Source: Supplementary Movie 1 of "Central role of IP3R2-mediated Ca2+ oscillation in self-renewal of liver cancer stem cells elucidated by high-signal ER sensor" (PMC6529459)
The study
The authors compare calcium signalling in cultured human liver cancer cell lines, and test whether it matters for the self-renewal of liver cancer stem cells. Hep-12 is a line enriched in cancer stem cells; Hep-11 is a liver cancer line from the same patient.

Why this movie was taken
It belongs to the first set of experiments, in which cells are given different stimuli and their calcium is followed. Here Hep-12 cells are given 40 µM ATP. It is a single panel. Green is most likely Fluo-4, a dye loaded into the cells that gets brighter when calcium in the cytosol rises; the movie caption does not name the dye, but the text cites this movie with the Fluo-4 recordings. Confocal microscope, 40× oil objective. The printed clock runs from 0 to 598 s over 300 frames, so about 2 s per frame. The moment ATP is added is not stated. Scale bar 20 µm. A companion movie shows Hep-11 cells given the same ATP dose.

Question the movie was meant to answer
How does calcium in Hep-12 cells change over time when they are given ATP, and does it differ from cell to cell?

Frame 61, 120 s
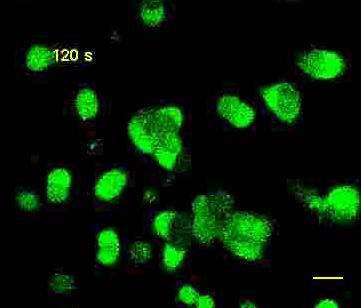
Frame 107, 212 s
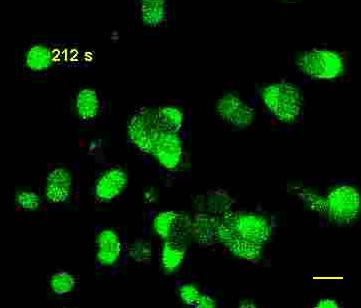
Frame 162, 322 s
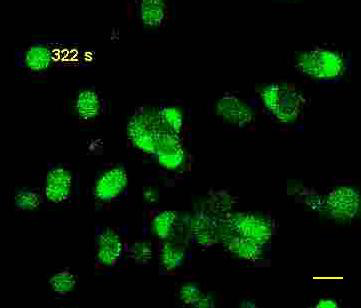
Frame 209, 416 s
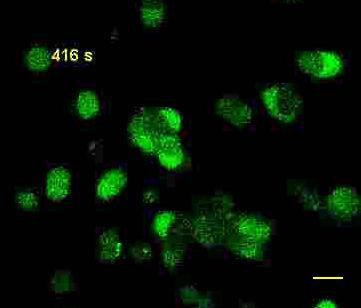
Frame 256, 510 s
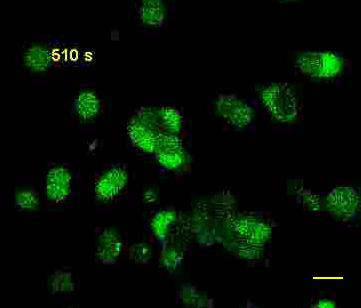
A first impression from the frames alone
The two touching cells may fire alternately with a preferred lag, not independently. Seen: the lobes flare one at a time and appear to take turns. The lower-right lobe is bright at 152 s, upper-left at 170 s, upper-left at 204 s, lower-right at 222 s, upper-left at 392 and 478 s, lower-right at about 492-494 s. Where both events are seen (152/170, 204/222, 478/494 s) they are separated by about 14-18 s, and in two of the three the lower-right lobe follows the upper-left. The notes read this as private timing. Inference: a repeated lag could instead mean weak delayed or inhibitory coupling, for example a released messenger, local ATP depletion, or slow IP3 transfer. Two rhythms with similar periods could give the same picture by chance, and the sheets sample only some frames.

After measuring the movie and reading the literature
Touching cells flash without a fixed delay
In the one pair examined, two touching liver cancer cells given ATP flash with calcium at different rates (ten flashes against four), with no fixed delay between them; the apparent turn-taking came from seeing only a few still frames.

Three tests of coupling cannot be run: blocking junctions, removing released ATP and driving one cell alone. The pair also gives only four lower-right spikes after the first response, so what follows concerns one pair and describes timing, not cause.

The flares the first reader saw are real. Each lobe can be near saturation while the other stays at baseline, with a seam between them, and bleed-through is negligible.

One-to-one turn-taking with a fixed delay is not there. The upper-left cell fires ten times and the lower-right four; 6 of 10 upper-left spikes have no follower within 24 s. The lower-right cell fires 5, 17, 10 and 22 s after the previous upper-left spike. The sampled 152/170 s pair joined the tail of one lower-right spike to the next upper-left one; the upper-left cell had in fact peaked just before it. Near frame 112 the upper-left cell fires 2-3 frames after the lower-right while that spike is still high, so strict mutual suppression is contradicted.

Some measurements lean the other way. Lenient lag tests give P=0.018-0.04, and the cross-correlation has a low hump with the lower-right cell following. But 11% of distant pairs pass the same test, over 40% of distant four-spike windows are as tight, and holding the upper-left cycles fixed gives P=0.175. That stricter test would find a delay with 3 s jitter in 92% of simulations, but one with 6-8 s jitter in only 39-59%. So a sharp delay is unlikely and a loose one remains open. The scattered phase adds nothing, because the phase test has about 10% power. Three of four other adjacent pairs switch more often than shuffled labels, which similar regular rhythms also do.

One weak lead remains: the lower-right cell rises slightly with 2 of 3 late upper-left spike feet. This is not bleed, but vanishes when those two are masked, and another cell rises at the second time.

Hep-11 cells barely oscillate and offer no test. The source paper reports per-cell oscillations and frequency; no passage or figure I opened gives neighbours' timing. The nearest paper opened describes lengthening, cell-specific intervals in HEK cells; coordinated neighbours are described in intact liver. Independent or negligibly coupled timing in this pair is the best explanation, about 78%.

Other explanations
1. Delayed or inhibitory coupling (the reader's idea). For: all 4 L spikes come 5-22 s after a U spike; lenient tests P=0.018-0.04. Against: 6 of 10 U spikes have no follower, lags vary fourfold, U fires 2-3 frames after L at 112 while L is still high. A loose excitatory delay is not excluded by power; strict mutual suppression is contradicted by the overlaps. About 8%.
2. Weak same-direction coupling or a shared private input, below spike threshold. For: L rises 3-4 noise units with the foot of U at 235-237 and 280-282; r=0.33-0.40 (P=0.03 to <0.01) with spikes masked; not bleed. Against: 2 of 3 U feet only; r=-0.06 once those two are masked; L flat at 189-191; pA elsewhere also rises at 281-282. About 12%.
3. One bilobed cell or bleed-through. Against: each lobe nears saturation while the other stays at baseline, with a seam. About 1%.
4. Field-wide rhythm or camera/codec artefact. Against: onsets not clustered (P=0.29), no repeated frames. About 1%.

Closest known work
Nearest: PMC10754692 (opened at passages). In stimulated HEK cells, intervals lengthen after onset and vary strongly between cells. Same: the lengthening, cell-specific intervals seen here. Differs: HEK, model-based, no touching-pair timing in the passages read.
PMC2917103 (opened at passages): calcium spikes as random sequences from channel noise; modelling with astrocyte data.
PMC4580325 (opened at passages): denser HeLa cells oscillate more, but gap-junction blockers do not change peak number; no pair timing there.
PMC6180170 (opened at passages): neighbouring hepatocytes in intact liver are coordinated, attributed to IP3 exchange (diffusion estimate about 1 s); the coordinated opposite of the 5-22 s scatter here.
PMC5514908 (not opened; abstract opening): ATP calcium signalling in liver cancer cells.
PMC6529459: the source.
What is left as new: nothing established; only the two-event subthreshold lead.

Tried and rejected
- Circular-shift lag test (P=0.018-0.04): too lenient, as 11% of 167 distant directed pairs pass 0.05.
- Phase test: dropped as support, power only 8-13%.
- Switch-count test against shuffled labels: liberal, since regular rhythms of similar rate switch often; 3 of 4 other pairs exceed it, U/L does not.
- Coincidence test over 91 pairs: smallest P 0.013, as expected by chance; U/L had 0 coincidences.
- Two far-apart cells stay within 2 frames for ten cycles, but P=0.10 by shift test.
- Doublet at x=108: late lags drift from +2 to -1 frames in a row, but over all spikes its switching is high (31 against 20.4), so it is not a clean uncoupled control.
- First subthreshold correlation (r=0.50) was inflated by U spikes; masked it is 0.33-0.40. The early-spike foot table in a check is unusable (baseline falls on other spikes).
- Two scripts failed (a check part-way, finished).

